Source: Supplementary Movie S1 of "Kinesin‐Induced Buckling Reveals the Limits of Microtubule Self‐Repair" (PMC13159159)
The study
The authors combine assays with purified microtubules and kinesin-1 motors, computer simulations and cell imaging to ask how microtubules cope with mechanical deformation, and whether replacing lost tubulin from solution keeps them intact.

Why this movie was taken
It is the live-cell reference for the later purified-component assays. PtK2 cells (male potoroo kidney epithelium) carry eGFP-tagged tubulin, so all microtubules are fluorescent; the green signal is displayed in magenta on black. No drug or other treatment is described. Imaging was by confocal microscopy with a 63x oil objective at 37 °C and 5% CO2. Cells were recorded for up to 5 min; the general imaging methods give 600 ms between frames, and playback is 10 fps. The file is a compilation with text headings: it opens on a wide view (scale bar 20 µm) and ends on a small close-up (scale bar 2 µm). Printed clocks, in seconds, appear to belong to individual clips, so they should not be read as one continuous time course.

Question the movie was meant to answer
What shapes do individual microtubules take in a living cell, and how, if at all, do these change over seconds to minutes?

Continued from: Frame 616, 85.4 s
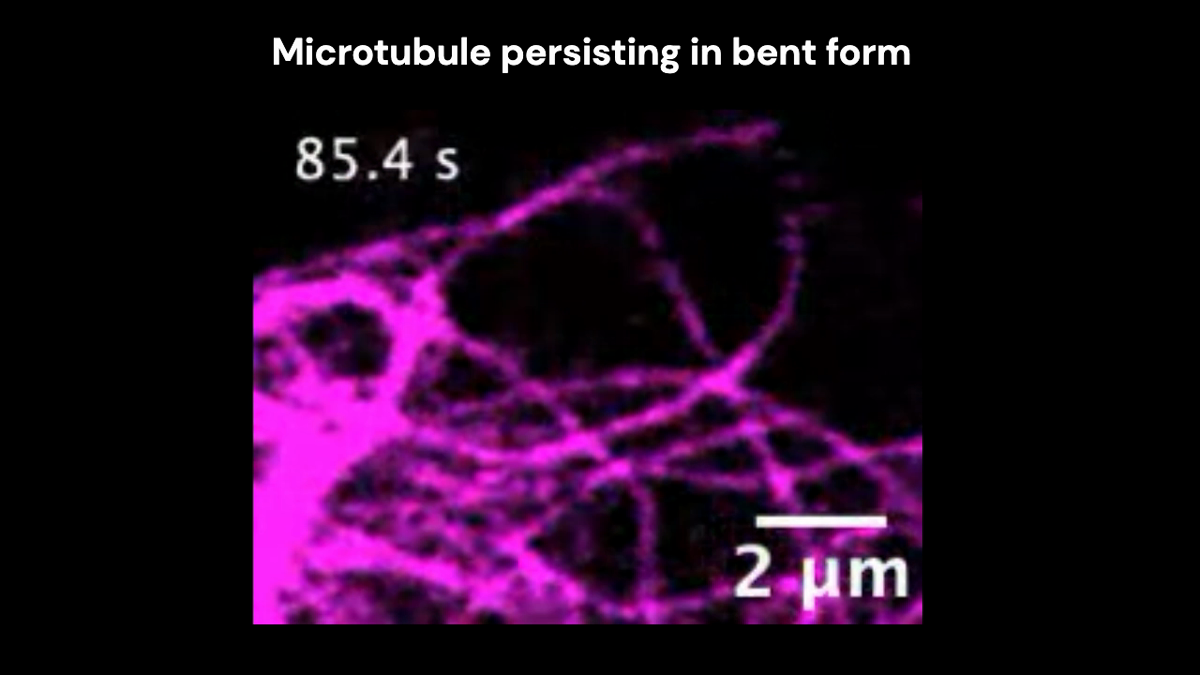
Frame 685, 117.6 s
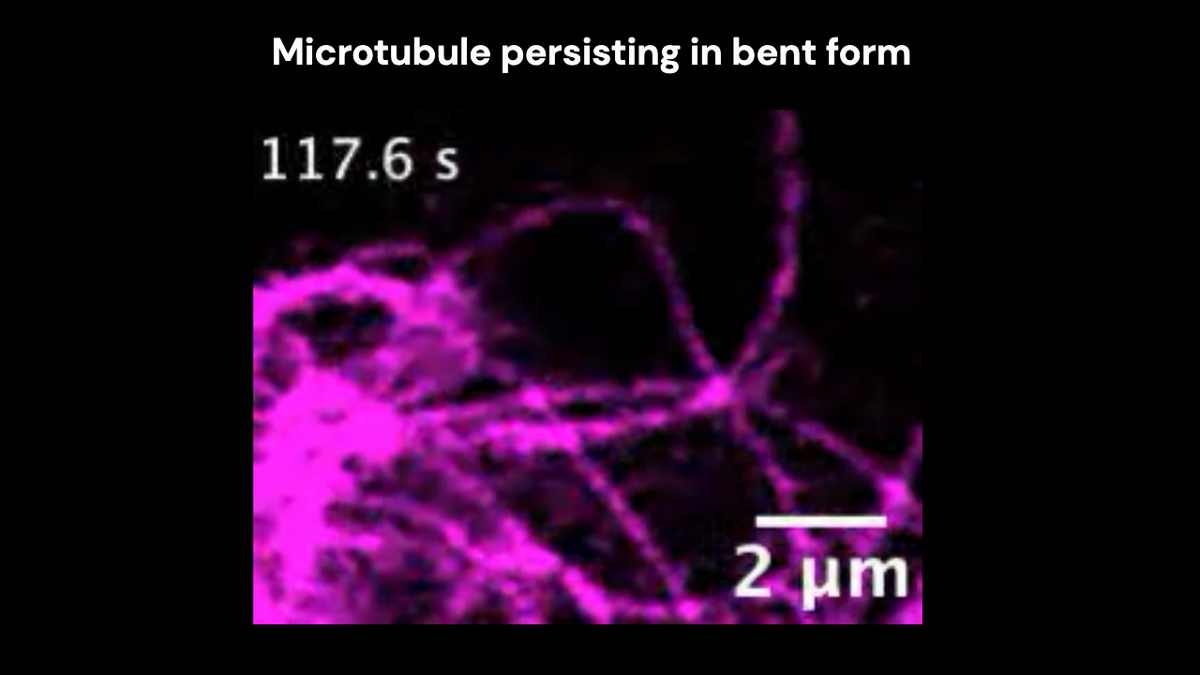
The arch outlives its dynamic neighbour, so its persistence does not depend on that companion bracing it. The second microtubule evidently switches to shrinkage: its projecting end retreats to the crest by 91 s, losing about 2.5 µm at roughly 0.5 µm/s, and by 97 s the near limb is again dim and single. This fits catastrophe and rapid loss of tubulin from the plus end, and further favours two bundled filaments over a branch.

Freed of its companion, the arch still varies between an angular and a rounded crest, while its far limb stays nearly straight and its far foot hardly moves, consistent with anchorage in the mesh under modest fluctuating forces. No lasting break appears by 118 s.

At that foot, one filament keeps extending and leaves the field by 102 s. Another strand lengthens beside it at about 0.15 µm/s until 112 s, then is only a short stub at 118 s, probably another catastrophe, although movement out of focus could contribute. Thus a bent microtubule can persist while adjacent polymers turn over within seconds.

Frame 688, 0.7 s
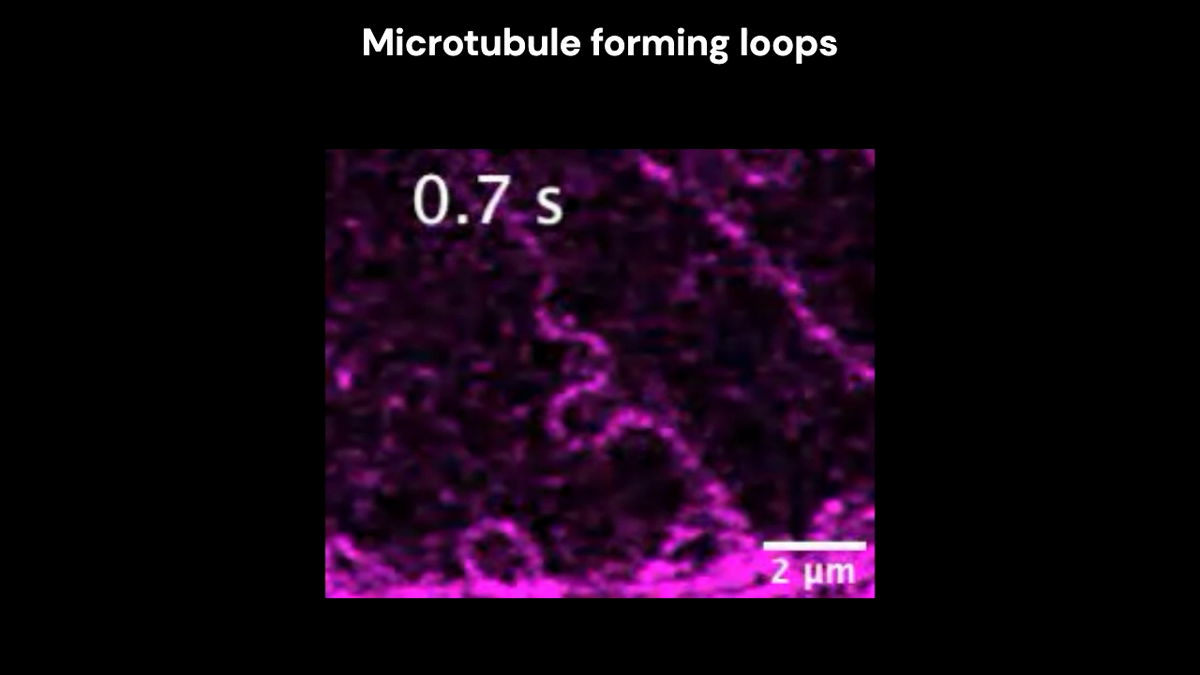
This is a new clip with its own clock, and the microtubule in it is already bent more tightly than the earlier arches. It leaves a tubulin-rich band, makes a smooth arch and then snakes through several alternating turns with radii of roughly 0.5–0.7 µm, packing about 10 µm of contour into a 7 µm span. At such radii the tube's outer wall would be strained by about 2%, twice the earlier estimate, yet no clear break is visible in the grainy signal.

Such short waves suggest compression against closely spaced supports, such as crosslinks, motors or elastic cytoplasm, since a free filament would bow in one long arc. A neighbour a few micrometres away is nearly straight over about 6 µm, so the force is probably local to this microtubule rather than a shear of the whole region.

At the band's edge, a ring about 1.5 µm across could be a looped microtubule or overlapping filaments. Loop formation itself is not yet shown.

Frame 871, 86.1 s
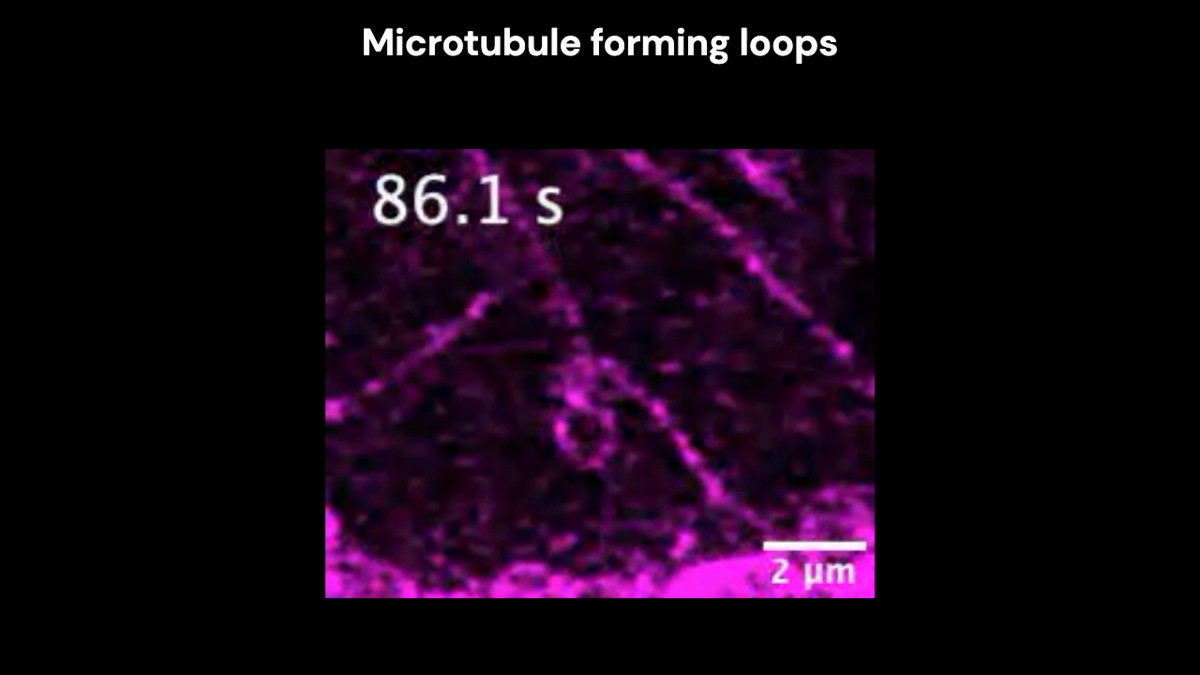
This microtubule gathers its scattered buckles into one closed loop, showing that bending can be strongly concentrated without evident severing. Its upper turns flatten by 15–29 s and the remaining trough deepens. The neck nearly closes at about 31 s, reopens to a clear U by 43 s, is still open at 57 s, and the sides cross by 62–65 s. At 86 s a ring about 1 µm across joins two much straighter limbs.

The reversals suggest fluctuating forces rather than a steady pull. Slack probably slides from the smaller waves into this bend as motors, crosslinks or flow draw its sides together; twist or out-of-plane bending could help them cross, after which the loop stays closed. At this radius, the outer wall strain would reach about 2.5%. Brief gaps along the way no longer stand out at 86 s, so focus or noise is likelier than a lasting break, though the crossing could conceal one.

A second strand appears along the lower limb by 29 s and is gone by 86 s, consistent with growth then shrinkage. The older ring at the band opens and fades. To the loop's other side, a new filament enters by 48 s, grows about 2 µm by 60 s, or nearly 0.2 µm/s, and then hardly advances.

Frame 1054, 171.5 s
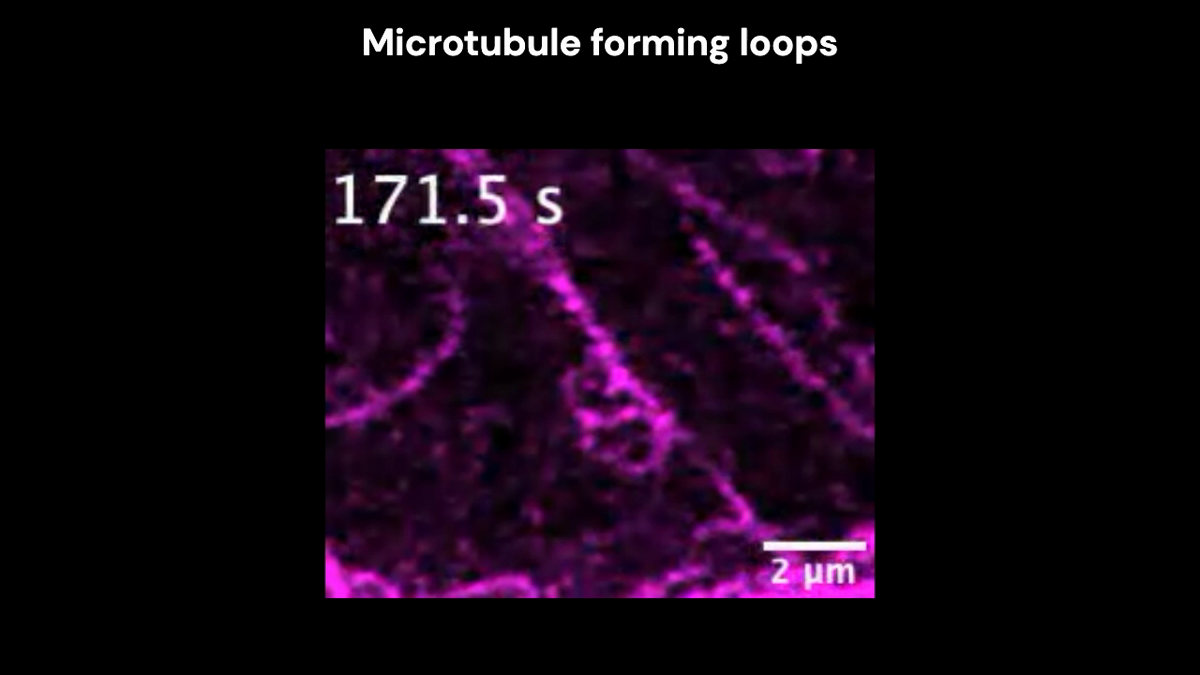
This looped microtubule becomes a compact, two-chambered coil rather than springing open. The ring widens to about 1.5 µm and gains a second chamber by 97–100 s, spreads into a tangle by 114 s, then settles by 130 s. It still changes shape, turning angular at 158 s and rounding again by 171 s. Several micrometres of extra contour probably slid in from the limbs, or a growing end was coiled in; motors or crosslinks at the crossings could hold it.

The lower limb shows a gap from 97 to 109 s, up to about 1.3 µm wide, which looks like a break. Yet its two ends do not shrink away, and the gap is bridged within about 1.5 s. Ordinary growth would need several seconds, so the limb more likely tilted out of focus or a second strand slid across. Soon afterwards a nearly straight, brighter strand runs past the coil, either limbs pulled taut or a second microtubule alongside. Another gap appears at 171 s.

The stalled neighbour resumes growth and curves into an arc by 130 s, probably being deflected as it extends, and still stands at 171 s. Near the band, a separate arch rises at the lower limb's base by 158 s and is only a hook at 171 s.

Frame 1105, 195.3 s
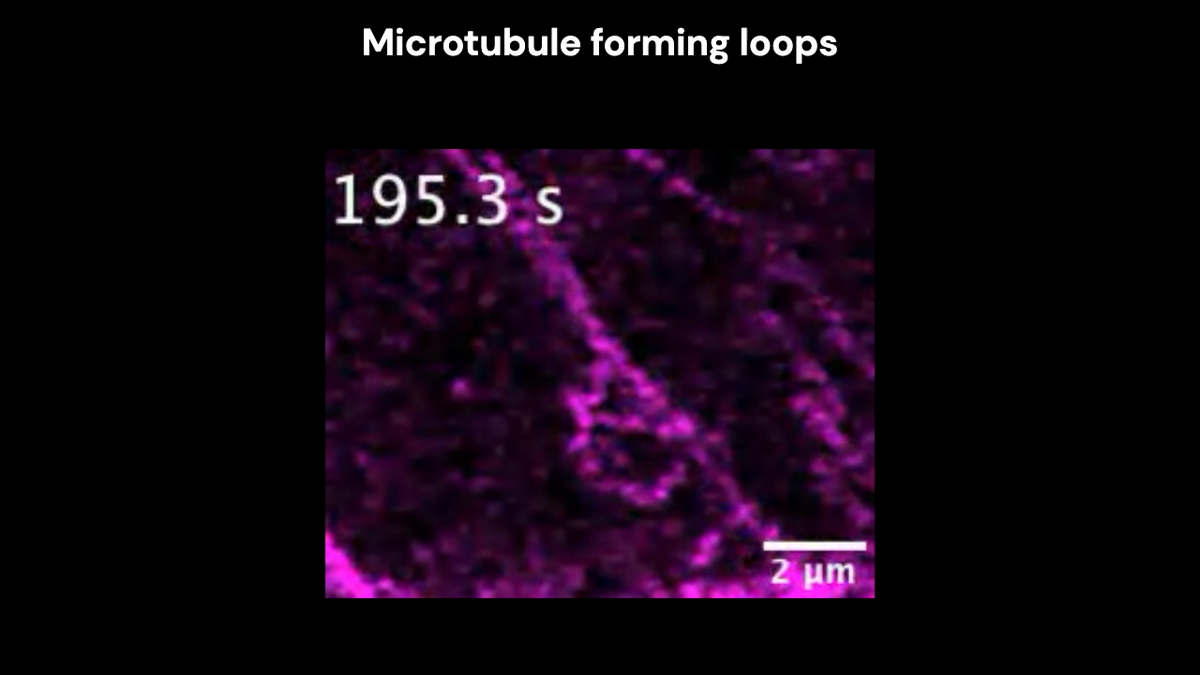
The coiled microtubule keeps its extra length through 195 s while partly relaxing its tightest bend. Its lower chamber widens from just over 1 µm to nearly 2 µm by 191 s, then looks angular again at 195 s. Contour probably slides between the two chambers while crossings, motors or crosslinks prevent the coil from unwinding. A nearly straight strand passing beside the closed outline at 183 s favours a second microtubule or separate strand alongside, though a limb pulled taut still fits. The lower-limb gap closes within about 4 s, so focus or noise is likelier than severing, although short regrowth remains possible.

The neighbouring arc does not last: its free end retreats about 1.5 µm by 176 s and the rest vanishes by 180 s, consistent with catastrophe and shrinkage at roughly 0.4–0.6 µm/s. The coil thus outlives a more gently curved neighbour, so sharp bending need not trigger rapid loss. Near the band, a small arch reappears by 187 s.

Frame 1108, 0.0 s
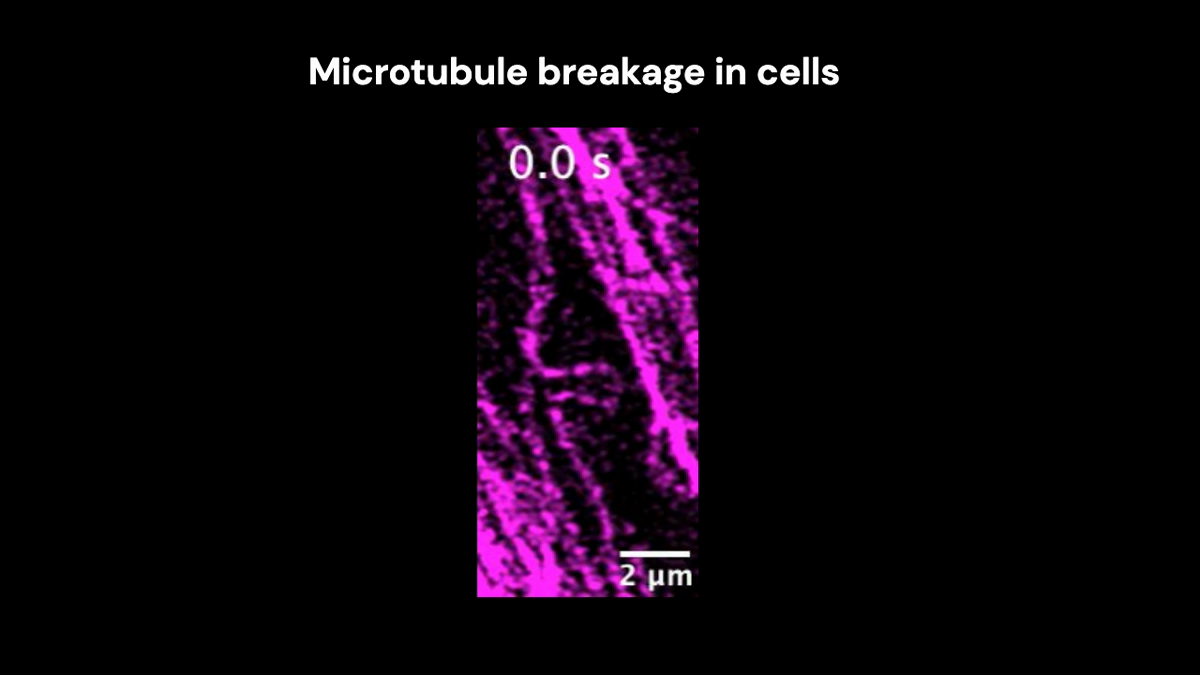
This new clip restarts the clock, and its microtubule is already folded into the tightest bend so far. It runs down a sparse gap between bundles, turns sharply sideways for about 2 µm, appears to double back about 0.7 µm away, then resumes its original direction. If this is one filament, its hairpin tip has a radius near 0.35 µm and an outer-wall strain of roughly 3–4%, which makes it a plausible place for the lattice to fail.

Nearby microtubules and the thick bundle stay nearly straight, so the force is probably local: compression along this filament, or motors dragging its slack sideways. The abrupt corners suggest crosslinks or anchors where the limbs enter the hairpin, though locally damaged lattice could also bend sharply.

Despite the heading, no breakage has been shown yet. The hairpin's tip is faint and its arms are patchy, so a pre-existing gap or two separate bent filaments remain possible. A real break should leave two ends that persistently separate, recoil or shrink; a newly exposed plus end, lacking a GTP cap, would often depolymerize.

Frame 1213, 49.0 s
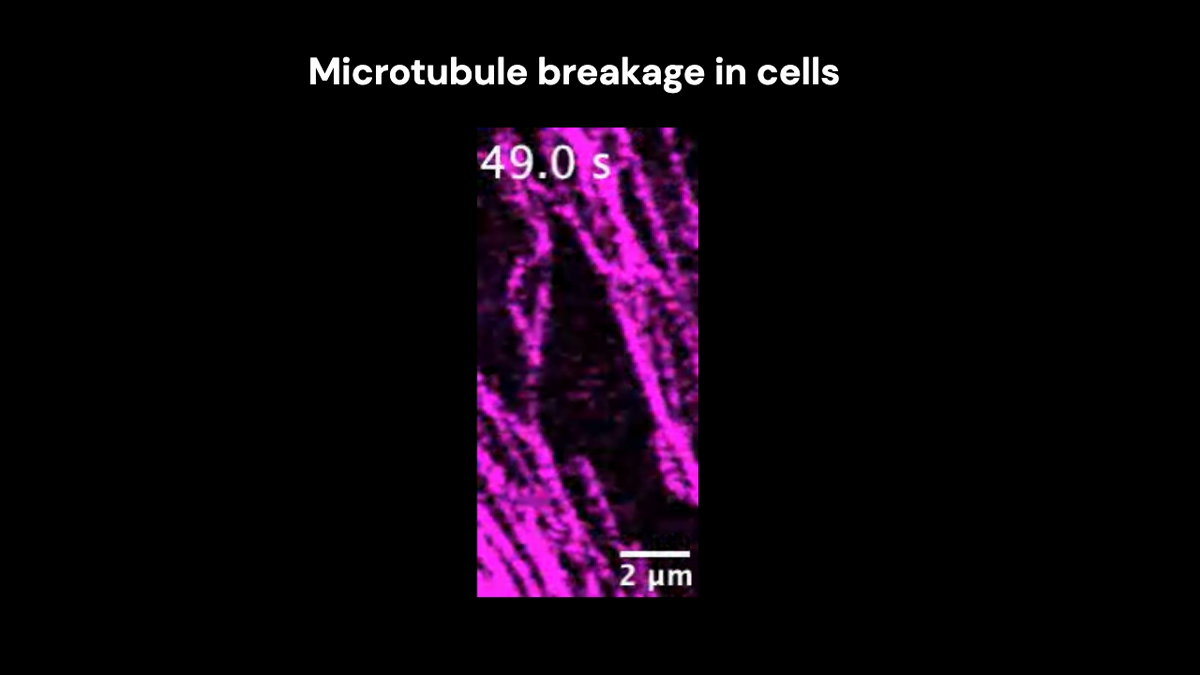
The folded microtubule first coils, is then drawn nearly straight, and only afterwards shows a gap, so it probably breaks at the end of this interval. Both arms of the hairpin can be traced into the two limbs at 3 s, which supports a single filament. Its tip rounds into a ring about 1 µm across by 6–11 s; the arms close together and the ring persists, variably pinched, until about 39 s, then becomes a crooked hook at 41 s.

By 43–45 s several micrometres of loop have gone, yet a short fold still appears to join the upper and lower limbs. That favours slack being pulled out over shrinkage from a cut in the loop, although a loose tail at 42 s leaves an earlier severing possible. The upper limb meanwhile splits around a narrow eye from 41–42 s, before the fold is lost, so it may hold some of that slack or be a second filament.

Between 45 and 46 s the join opens into a gap just under 1 µm wide. The lower limb's end then retreats about 1.5 µm by 49 s, roughly 0.5 µm/s, as expected of depolymerization from a new end; recoil or loss from focus could contribute. Nearby bundles stay straight, supporting local stress.

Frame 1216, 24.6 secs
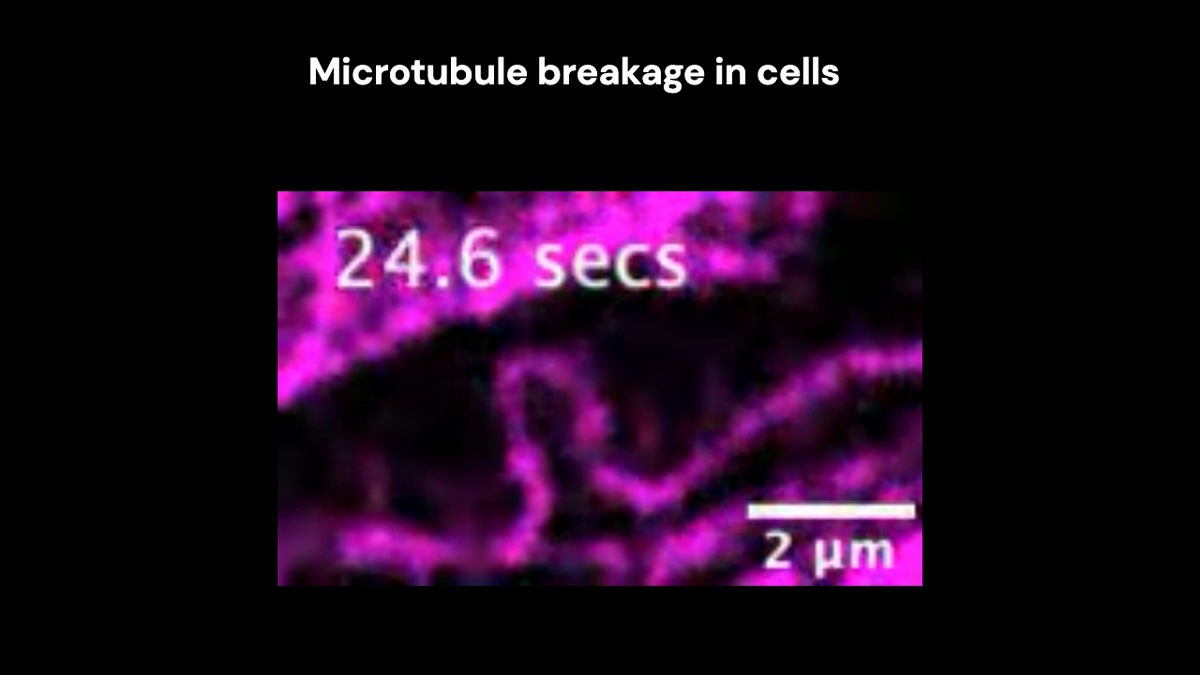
This is a new clip with its own clock, and its microtubule, probably a single filament, is already buckled into a compact S at 24.6 s. It rises about 2 µm from a strand at its base, turns over a crest about 1 µm wide, drops into a trough and leaves along a much straighter limb. Roughly 5 µm of contour is packed into a span of about 2 µm, so compression is concentrated here, probably between anchors at the base strand and along the far limb. At a crest radius near 0.5 µm, outer-wall strain would be about 2.5%, similar to the looped microtubule that survived.

The filament still looks continuous. The crest and descending limb are fainter than the far limb, but tilt out of focus is likelier than tubulin loss. If it breaks, two facing ends should appear, with the new plus end probably shrinking faster than the more stable minus end; recoil alone would straighten both pieces without shortening them.

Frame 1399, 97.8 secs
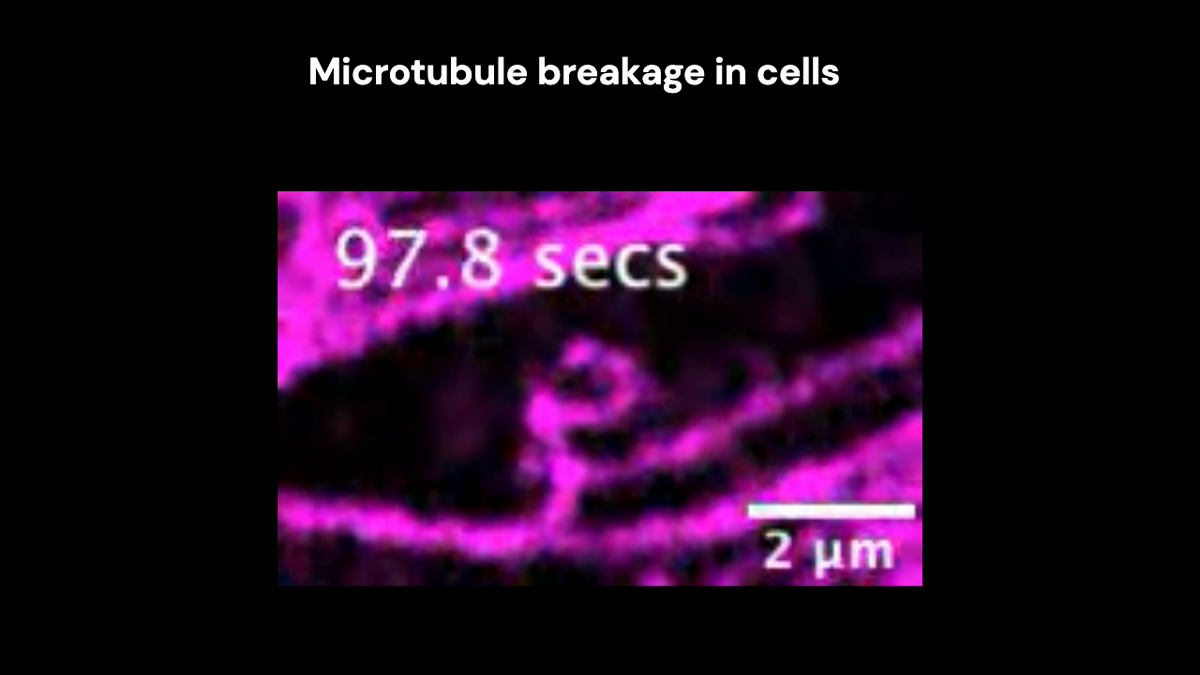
This buckled microtubule draws its S into a closed loop, and its apparent breaks on the way prove brief. The neck is already narrow at 28–32 s, reopens, and narrows again later, so the closure is reversible at first. At 39 and 49 s the crest is missing, leaving two upright limbs that face each other about 1 µm apart, as severing at the tightest bend would. Yet the complete crest is visible at 41 and 47 s and again by 52–53 s. Regrowth that retraced the arch within a few seconds is implausible, so the crest probably tilted out of focus.

The far limb behaves similarly. Its upright part is interrupted at 57–61 s and at 64 s, but continuous at 63 and 65 s. From 75 s a ring just over 1 µm across sits on a stem, and by 83–86 s the far limb meets that stem at its foot. The stem could be two zippered limbs of one filament, or one microtubule with a curled end touched by another; here a real break could be hidden. By 98 s the ring is flattened and tilted, so it is still being deformed. Neither side shows sustained shrinkage, which fits an intact lattice or stabilized ends.

